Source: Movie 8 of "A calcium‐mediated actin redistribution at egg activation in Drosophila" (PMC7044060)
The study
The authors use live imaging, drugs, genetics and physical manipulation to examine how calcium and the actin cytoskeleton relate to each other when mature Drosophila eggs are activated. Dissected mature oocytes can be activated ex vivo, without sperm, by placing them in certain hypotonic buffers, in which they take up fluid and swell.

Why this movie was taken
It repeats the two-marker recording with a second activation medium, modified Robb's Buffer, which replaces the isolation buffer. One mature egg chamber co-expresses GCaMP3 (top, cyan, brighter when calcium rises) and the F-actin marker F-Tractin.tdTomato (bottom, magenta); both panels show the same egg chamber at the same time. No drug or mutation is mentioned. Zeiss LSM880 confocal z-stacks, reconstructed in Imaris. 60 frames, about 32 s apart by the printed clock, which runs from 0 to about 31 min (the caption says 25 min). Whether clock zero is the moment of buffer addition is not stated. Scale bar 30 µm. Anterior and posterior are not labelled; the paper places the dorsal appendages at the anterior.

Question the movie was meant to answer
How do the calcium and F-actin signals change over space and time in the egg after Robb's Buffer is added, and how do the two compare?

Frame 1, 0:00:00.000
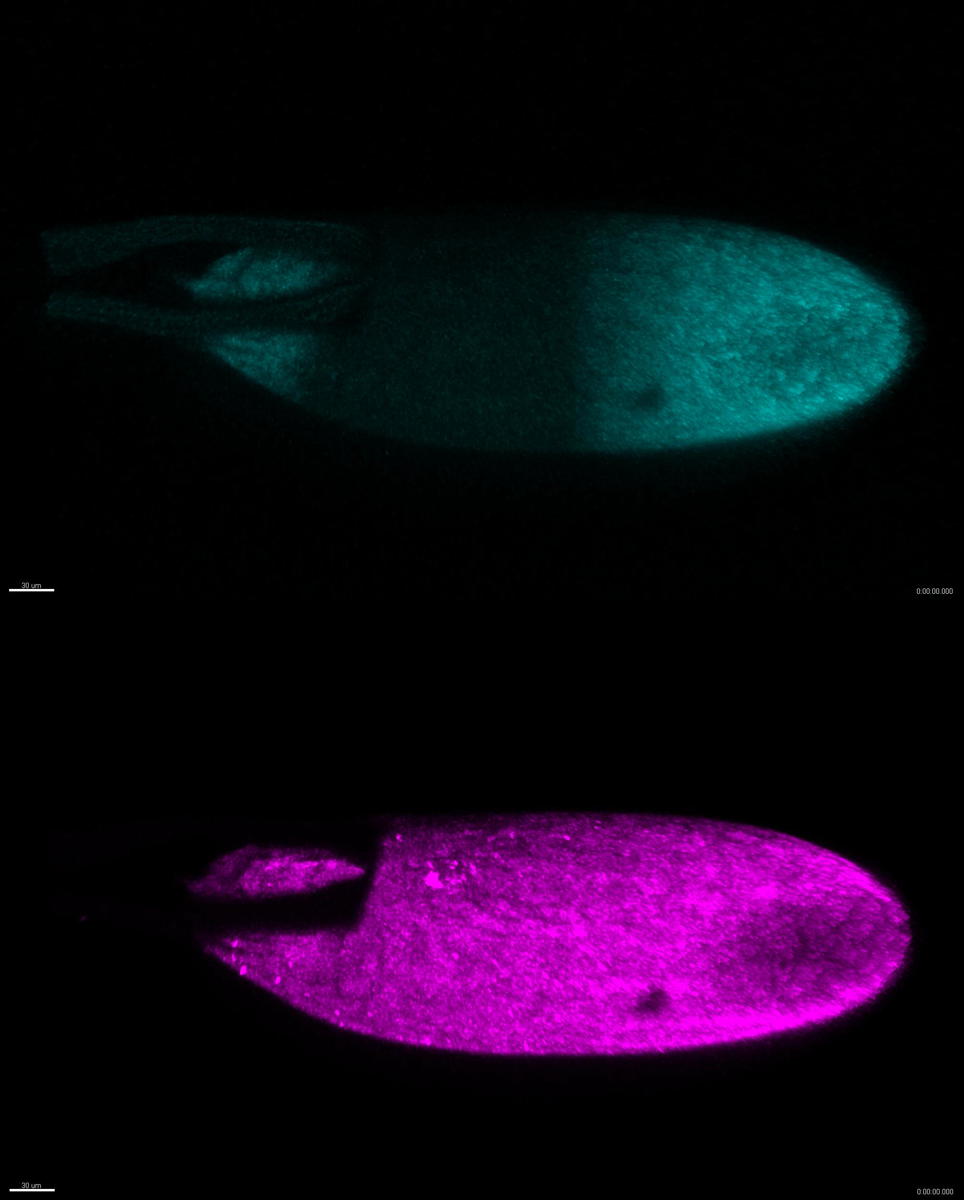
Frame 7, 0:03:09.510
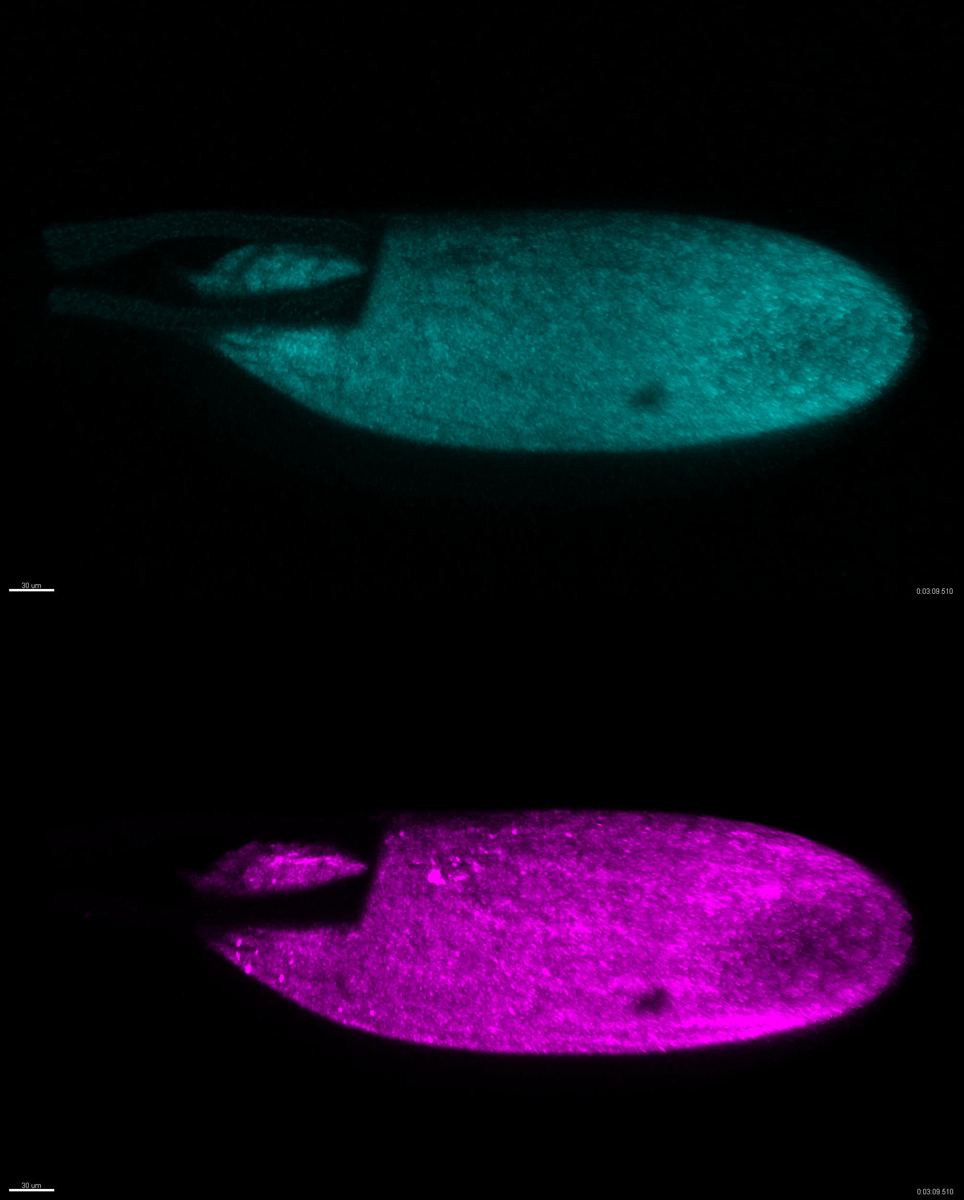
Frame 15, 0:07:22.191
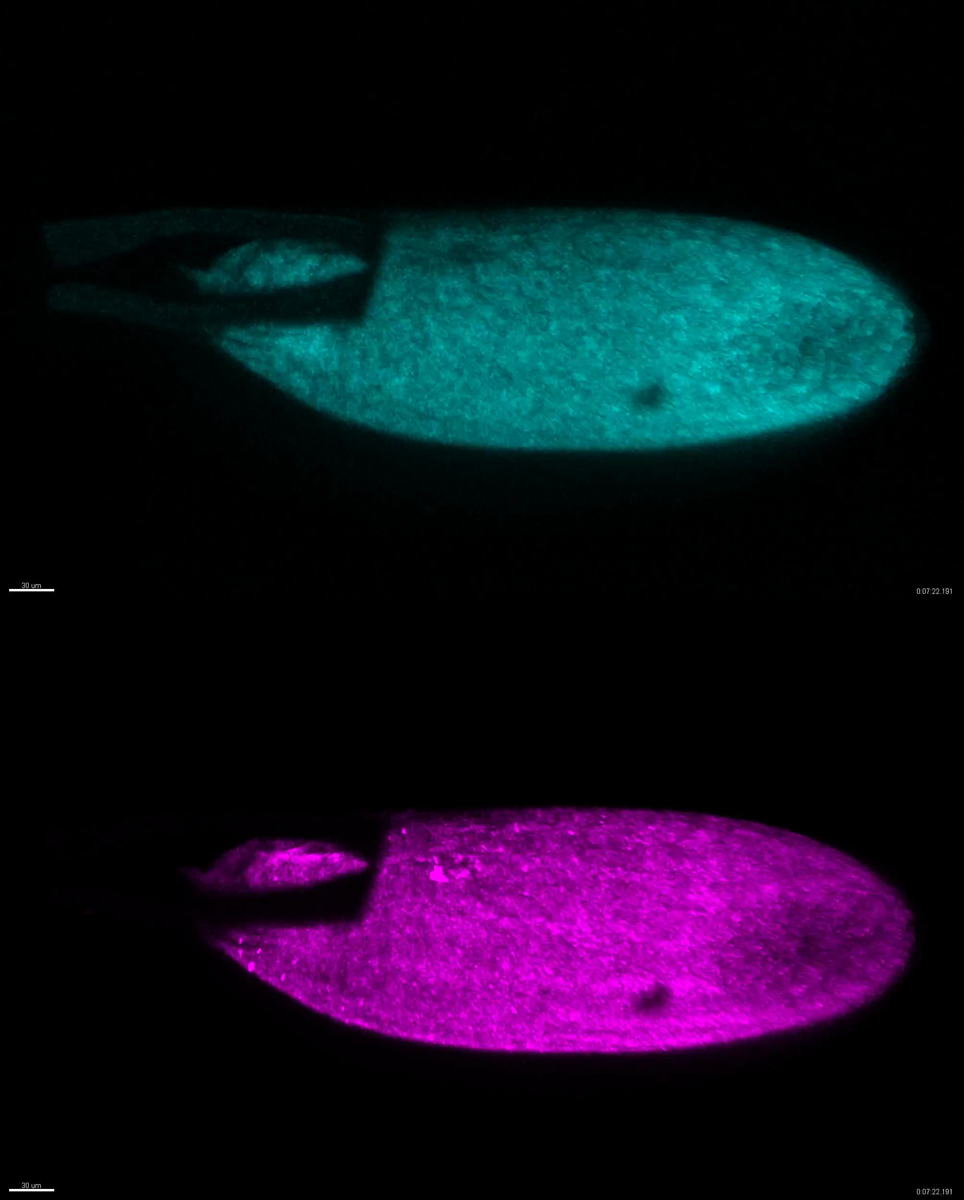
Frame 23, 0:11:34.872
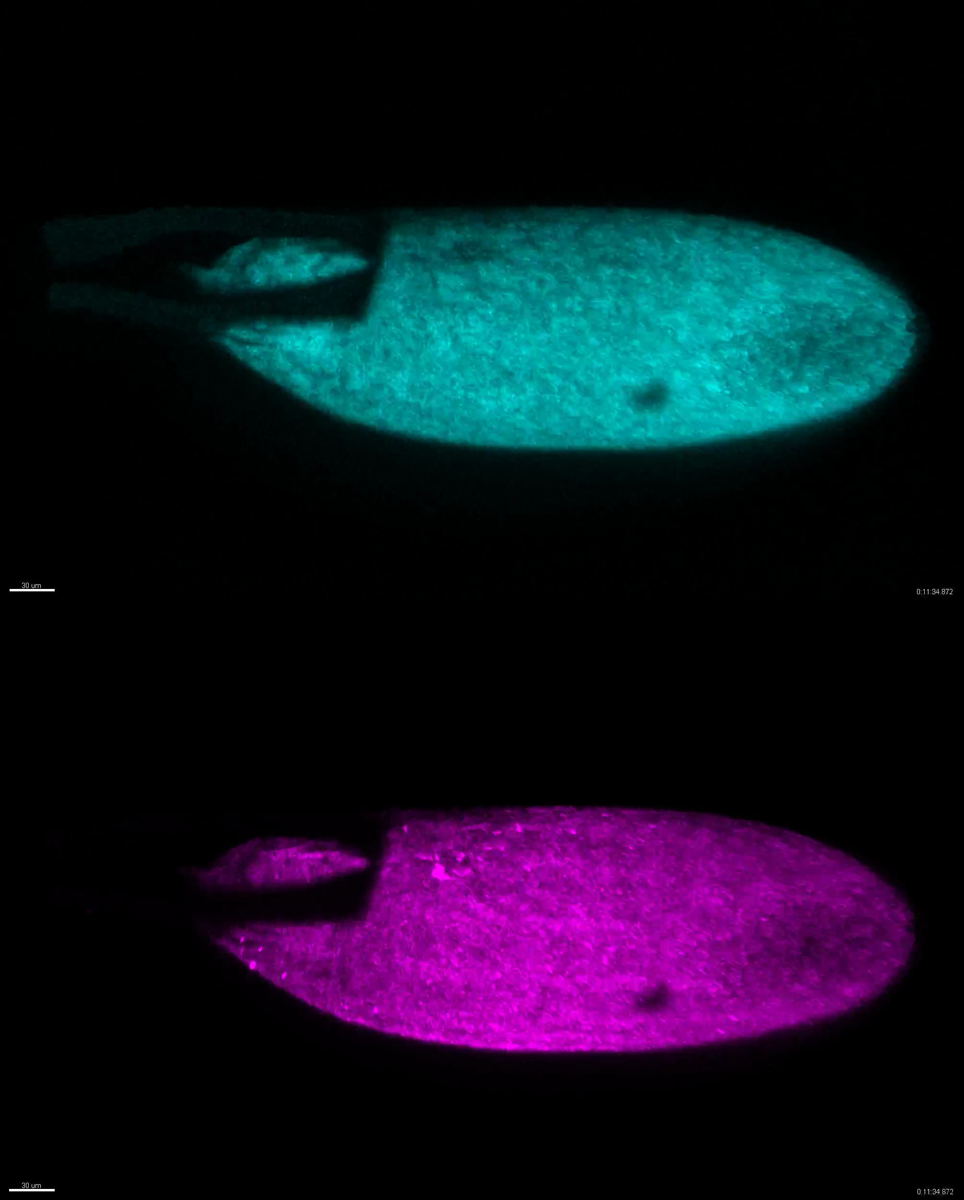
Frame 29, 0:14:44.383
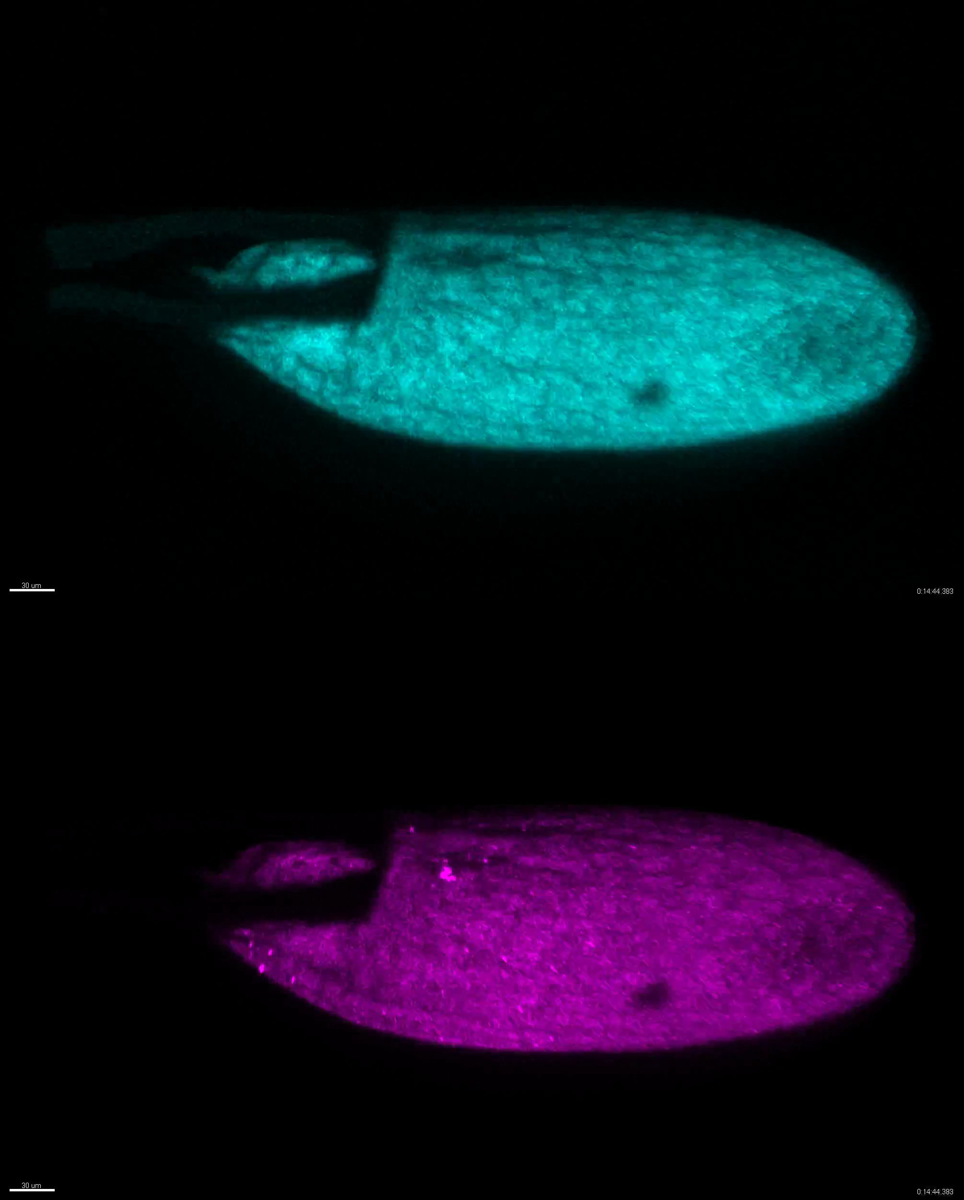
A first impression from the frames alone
Slow F-actin loss repeats the two-ended calcium geometry about ten minutes later. Seen: F-Tractin falls first toward the posterior, then around the anterior, while the mid-egg stays bright until about frame 24 and then fades. GCaMP3 rises over the same period, so the fade is not shared optical loss. The notes estimate speeds of about 0.3 and 0.5 µm/s, slower than the calcium fronts. Inference: if calcium simply started a fixed local delay, the actin fronts should move at about the calcium speed. A slower front means the delay grows toward mid-egg, or actin has its own propagation, for example through Rho-family signalling, severing factors or cortical tension. A published link between calcium and actin makes the ordering expected; the unequal delay is the part worth attention.

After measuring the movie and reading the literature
Actin fades minutes after calcium, from both ends
In one fly egg activated with Robb's buffer, the actin signal fades inward from both ends about 9 to 14 minutes after calcium arrived at the same place; the wait may lengthen by up to about three minutes towards the middle, but that part is not consistent across the egg.

After Robb's buffer, calcium sweeps this egg from both ends and meets in the middle within about two minutes of the first frame. Much later, the F-actin marker fades in the same two-ended order (1 of 1 egg). The fade starts near the posterior pole around frame 6 and at the anterior around frame 18, closing near mid-egg at frames 28-31. The signal is flat before and after, so bleaching is not the cause. Two flaws matter: a shared step at frame 25, with a jump in the outline, and a dark posterior patch present from frame 1.

The first reader argued that the delay is unequal. Several needed tests cannot be run: the posterior calcium front was missed, there is no untagged control, and no second Robb's movie was supplied. Where calcium arrival was recorded, the delay is about 9-11 min to onset and 12-14 min to half loss. I first took its small spread as a fixed delay, but calcium crosses that region in only three frames, so spread is a weak test. Regressing loss time on calcium arrival is stronger. On the anterior side a fixed delay is rejected in favour of a lengthening one in 16 of 36 fits, in the opposite direction in 3, and undecided in 17. Two of three bands show lengthening, by 0.3-2.7 min; the third does not. Removing the frame-25 step strengthens it.

In the posterior half, actin advances at roughly 0.3-0.5 µm/s. The delay there would be fixed only if calcium also ran near 0.3 µm/s; published speeds are higher. In Movie 6, in another buffer and with actin rising, lag grows from the posterior pole to mid-egg (slope 1.71), then shrinks (0.42), averaging 0.95.

So the geometry is confirmed, a longer mid-egg delay is plausible, and an actin front of its own is untested. A calcium-started local process remains the simplest account: the paper finds no actin front when calcium is blocked in swollen eggs, and actin starts where calcium starts.

The paper reports two-ended actin after calcium, and its own activation-buffer averages contain a lag widening from about 2 to 4 min. The passages read do not state the long lag in Robb's buffer, or that the change is a lasting loss starting while calcium still rises. They give a similar speed for both fronts. What remains new is a timing detail from one egg. Imaging from before buffer addition, with untagged tdTomato, would settle it.

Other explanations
1. Self-propagating actin-loss front (Rho, severing factors, tension). For: actin fronts slower than calcium; slope above 1 in 16 of 36 anterior fits. Against: loss starts where calcium starts; slope near 1 on the short recorded posterior side; third band and Movie 6 overall do not require it. Not testable here. About 10%.
2. Calcium level or dose threshold. For: GCaMP keeps rising during the delay, and a dose rule could make the delay vary with place. Against: GCaMP fold at loss onset differs from 4.6-4.8 anterior to 3.1 near the posterior pole. A time integral was not tested. A version of local triggering.
3. Swelling, flattening or dilution. Against: outline changes of a few to about 13 px with a 40-45% fall; swollen 2-APB eggs lack a front. May add to rim changes. About 5%.
4. Bleaching, focus or display. Bleaching excluded by the flat stretches. The frame-25 seam can shift front speed and delay slopes (1.3-1.8 raw, 2.0-2.7 seam removed), though not the ordered loss before and after it. About 3% as a full explanation.
5. Probe behaviour rather than filament loss. No untagged control; Lifeact shows travelling changes in another buffer. About 5-10%.

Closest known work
Nearest: PMC7044060 (source, opened). Same: two-ended order, calcium dependence, lag widening in activation buffer. Left as new: the 9-14 min lag, loss without recovery during rising calcium, and slower fronts in Robb's buffer, in one egg.
PMC7252351 (opened): calcium waves in Robb's buffer at 1.6-1.9 µm/s in controls; no local actin timing in passages read.
PMC8331238 (opened): model of swelling, actin dispersal, calcium wave, then actin wavefront; no local delay in passages read.
PMC4400597 (opened): calcium wave needs intact actin; swelling separable from the wave.
Search hits only, not opened: PMC2570615 and PMC7158055 (echinoderm eggs, calcium and actin remodelling); PMC9206115 (Rho/F-actin excitable waves).

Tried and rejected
My first reading, that a 3-4% spread shows a fixed delay and refutes the unequal-delay idea, was withdrawn: calcium crosses the recorded region too fast for that test, and the slope test often rejects a fixed delay. Against the growing-delay reading: third band (0 of 12 fits above 1, 3 of 12 below), posterior recorded strips near 1, Movie 6 overall slope 0.95 and anterior half 0.42. Bleaching rejected. Clock gap at frame 24/25 rejected. Constant GCaMP level rejected as a trigger (CV 13%). Narrow anterior strips in the upper bands cross the appendage gap and gave unusable fits, so those bands start at x=400. A 3-7% actin rise travelling ahead of the loss was not claimed: bleed-through or tilt possible. Movie 6 frame interval is inferred from its legend.

